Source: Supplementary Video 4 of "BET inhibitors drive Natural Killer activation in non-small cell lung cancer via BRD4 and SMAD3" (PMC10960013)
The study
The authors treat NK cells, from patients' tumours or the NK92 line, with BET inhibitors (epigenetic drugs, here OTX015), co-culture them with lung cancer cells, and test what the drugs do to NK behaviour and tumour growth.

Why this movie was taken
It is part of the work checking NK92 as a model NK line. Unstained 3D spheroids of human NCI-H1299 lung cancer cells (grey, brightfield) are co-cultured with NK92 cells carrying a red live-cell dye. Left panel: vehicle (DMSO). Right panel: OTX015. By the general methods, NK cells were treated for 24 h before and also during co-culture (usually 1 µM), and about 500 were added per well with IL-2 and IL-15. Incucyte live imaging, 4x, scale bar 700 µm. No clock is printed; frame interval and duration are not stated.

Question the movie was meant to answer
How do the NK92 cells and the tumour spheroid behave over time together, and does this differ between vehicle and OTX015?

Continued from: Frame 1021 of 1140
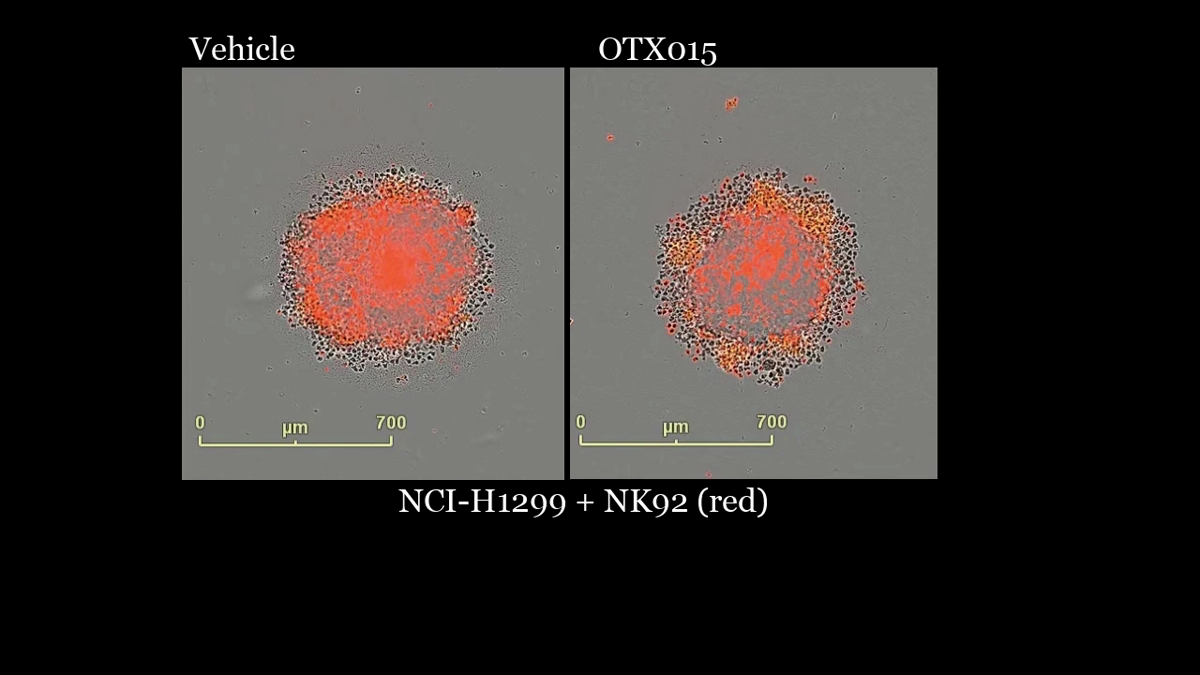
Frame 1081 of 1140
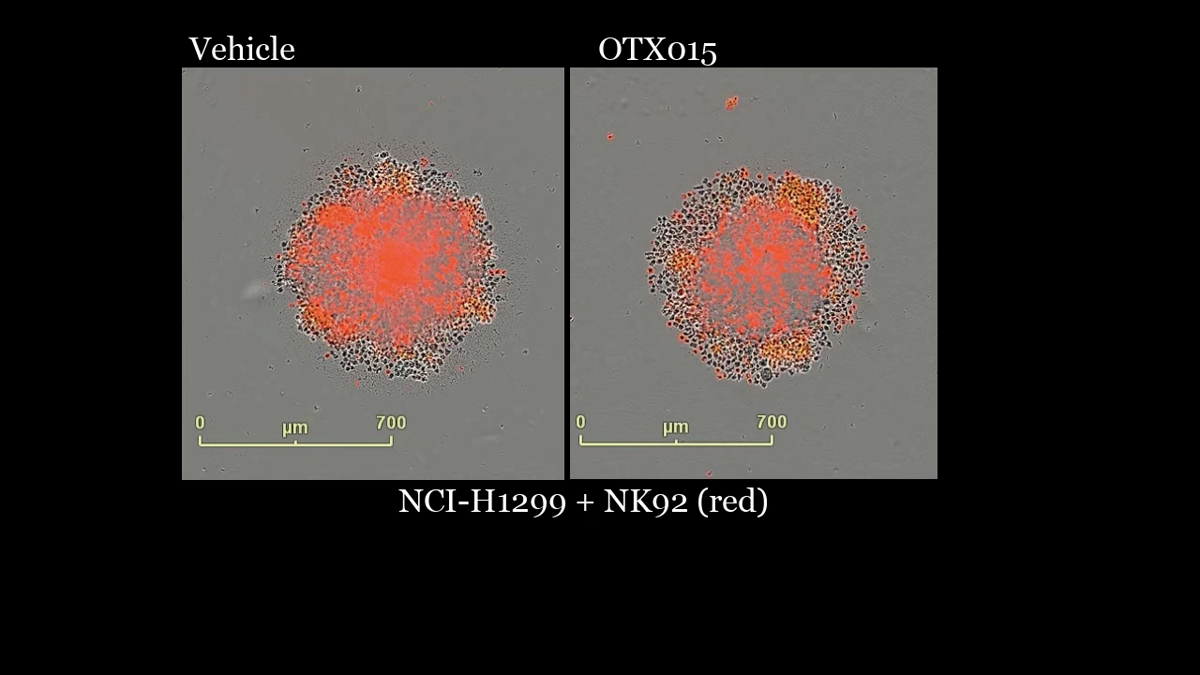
The NK92 cells keep regrouping in the rims, and the vehicle margin increasingly resembles the treated one. In the OTX015 well, the upper band I described last time first condenses into a clump that juts outward, then draws back into a compact oval. The flank clump shrinks, and one broad clump near the lower pole replaces most of the two there. The swollen round cell beside them hardly moves, so local crawling and NK–NK adhesion explain this better than rotation, though a tilt could contribute. Label also fills a transient bare band across the lower core, again showing that such gaps are not lasting tumour loss.

In the vehicle well, the upper-shoulder NK clump disperses, while granular clumps stand out at the top and lower flanks among a thicker loose fringe. OTX015 is therefore not required for this rim organisation, which may simply develop later without it. The fringe accounts for nearly all of the vehicle's roughly 10% gain in outline, since its labelled body no longer enlarges. The treated outline gains about 7%. Vehicle core label remains broader, though its core also shows more gaps than before. With both aggregates still enlarging, killing is unproven.

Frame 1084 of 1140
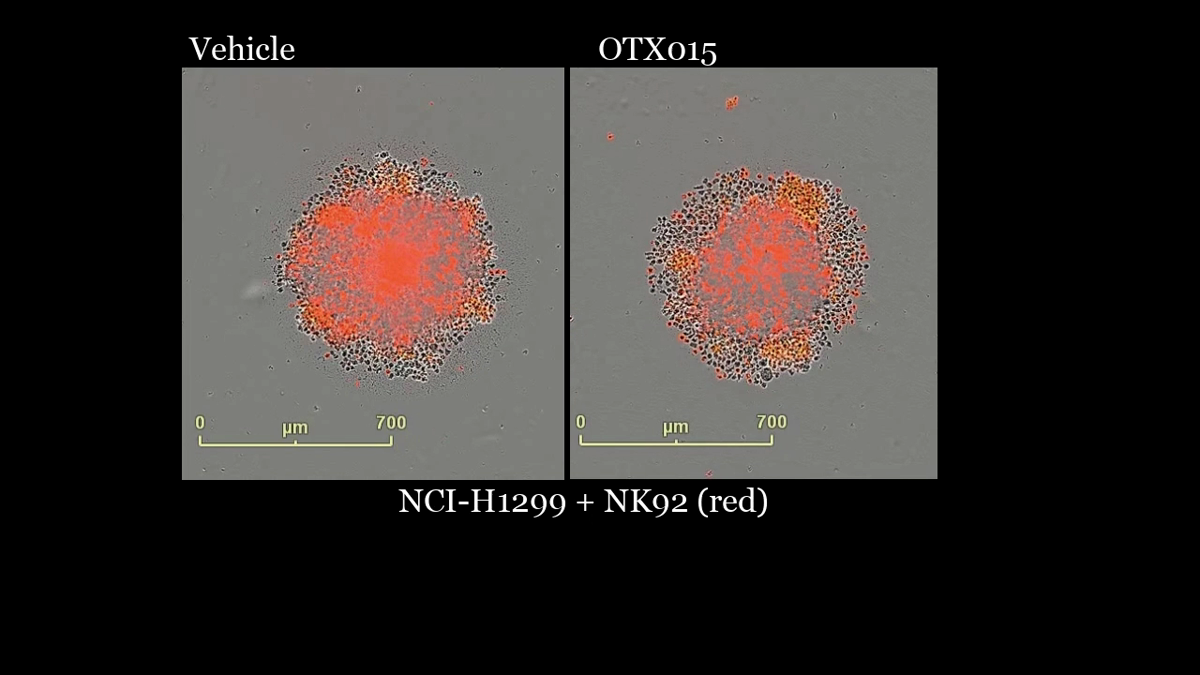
Neither co-culture changed over this very short interval. In the OTX015 well, the NK92 clumps on the upper shoulder, flank and lower pole, the swollen round cell and individual fringe cells all keep their positions. The vehicle's NK clumps, core label and loose margin are likewise unchanged.

Even single cells in the loose fringe hold still because the movie holds each acquired image for about 30 frames, and these frames repeat one of them. The stillness is therefore not evidence that NK crawling has stopped or that the clumps have become stable. The state reached last time stands: both tumours remain whole within an NK-containing loose rim, vehicle core label is broader, and killing is unproven in either well.

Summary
NK92 lymphocytes, sustained by IL-2 and IL-15, find and adhere to a cohesive lung tumour spheroid. The dye reports their location, not killing. The movie holds 37 successive images, about 30 frames each, with no clock. At frame 1, NK cells form a collar with loose cells around it. By frame 31 the loose cells have thinned and NK label lies over the core, favouring crawling and adhesion over settling alone. Vehicle label covers about 80% of the core by frame 61 and over 90% by 91, when treated coverage is about 60%; treated coverage then reaches roughly 80% and stays a mosaic. One vehicle lobe is reached late, through frames 271–751.

From frame 91 both aggregates enlarge: outline area grows about 2.6-fold in vehicle and 2.2-fold with OTX015 by the end. A loose fringe of rounded, weakly labelled cells appears around the treated tumour by frame 271 and fluctuates as it widens. It becomes pronounced in vehicle around frame 661 and remains narrower there. The densely labelled inner bodies start alike, but the vehicle one grows about 70% from frame 271 while the treated one gains about 20% with fluctuations. NK clumps form and disperse in both rims. Both bodies repeatedly turn as joined units, by 10–40° between images (frames 91, 421, 601, 781, 901).

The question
The movie answers partly. NK92 cells attach to, spread over and persist on both tumours (frames 1, 31, 271), so neither condition prevents engagement. The wells differ in degree: vehicle has broader, more continuous core label (61–91, 901, 1084), while OTX015 has an earlier, wider loose margin (421, 661, 1084) and, late on, a smaller inner body (661, 1084). The treated margin could reflect loosening tumour cells or accumulating NK cells.

The movie does not show that OTX015 improves killing. Neither tumour disintegrates, depth is unresolved, and no death marker is present. There is one spheroid per condition, starting shapes differ, and no drug-only spheroid separates direct tumour effects from NK effects. Persistence is not proof of no killing: in cervical carcinoma, primary NK cells destroyed spheroids much more slowly than monolayers [PMC4422268]. The paper's flat co-culture of the same two lines (Supplementary Video 3, 48 h) shows a clearer contrast: cover by unlabelled cells rises in vehicle and roughly halves with OTX015. It too lacks a drug-only well, and more NK label is present there in the treated field from the start.

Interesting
1. Both aggregates sort into a compact inner body and a loose rim, earlier with OTX015. The rim could be shed tumour cells or dye-diluted NK92 daughters; NK92 cells do dilute a division dye over 48 h in culture [PMC8926178]. The layering is clear, but its composition is uncertain; some rim cells are labelled NK cells. Stable, different nuclear reporters in each population, a division dye and NK-free controls would resolve this.

2. Fine particles form a halo around the vehicle spheroid, strongest near frame 781 and fainter by 1084, and stay sparse around the treated one. Rim cells are about equally sharp in both wells, so focus is unlikely to explain it all. They may be fragments from cell turnover, meaning more death or less clearance in vehicle. I am moderately sure of the difference but unsure of its cause. Annexin V and caspase-3/7 reporters in replicate wells would test it.

3. The inner body enlarges much more in vehicle than with OTX015 (frames 271, 661, 1084). Restrained tumour growth, by drug or NK cells, is possible: OTX015 alone slows some lung cancer lines but not others [PMC5354535]. Flattening or NK redistribution could mimic it, because the boundary is drawn by NK dye. My confidence is low to moderate. Three-dimensional tumour-reporter volume and EdU, with and without NK cells, would discriminate.

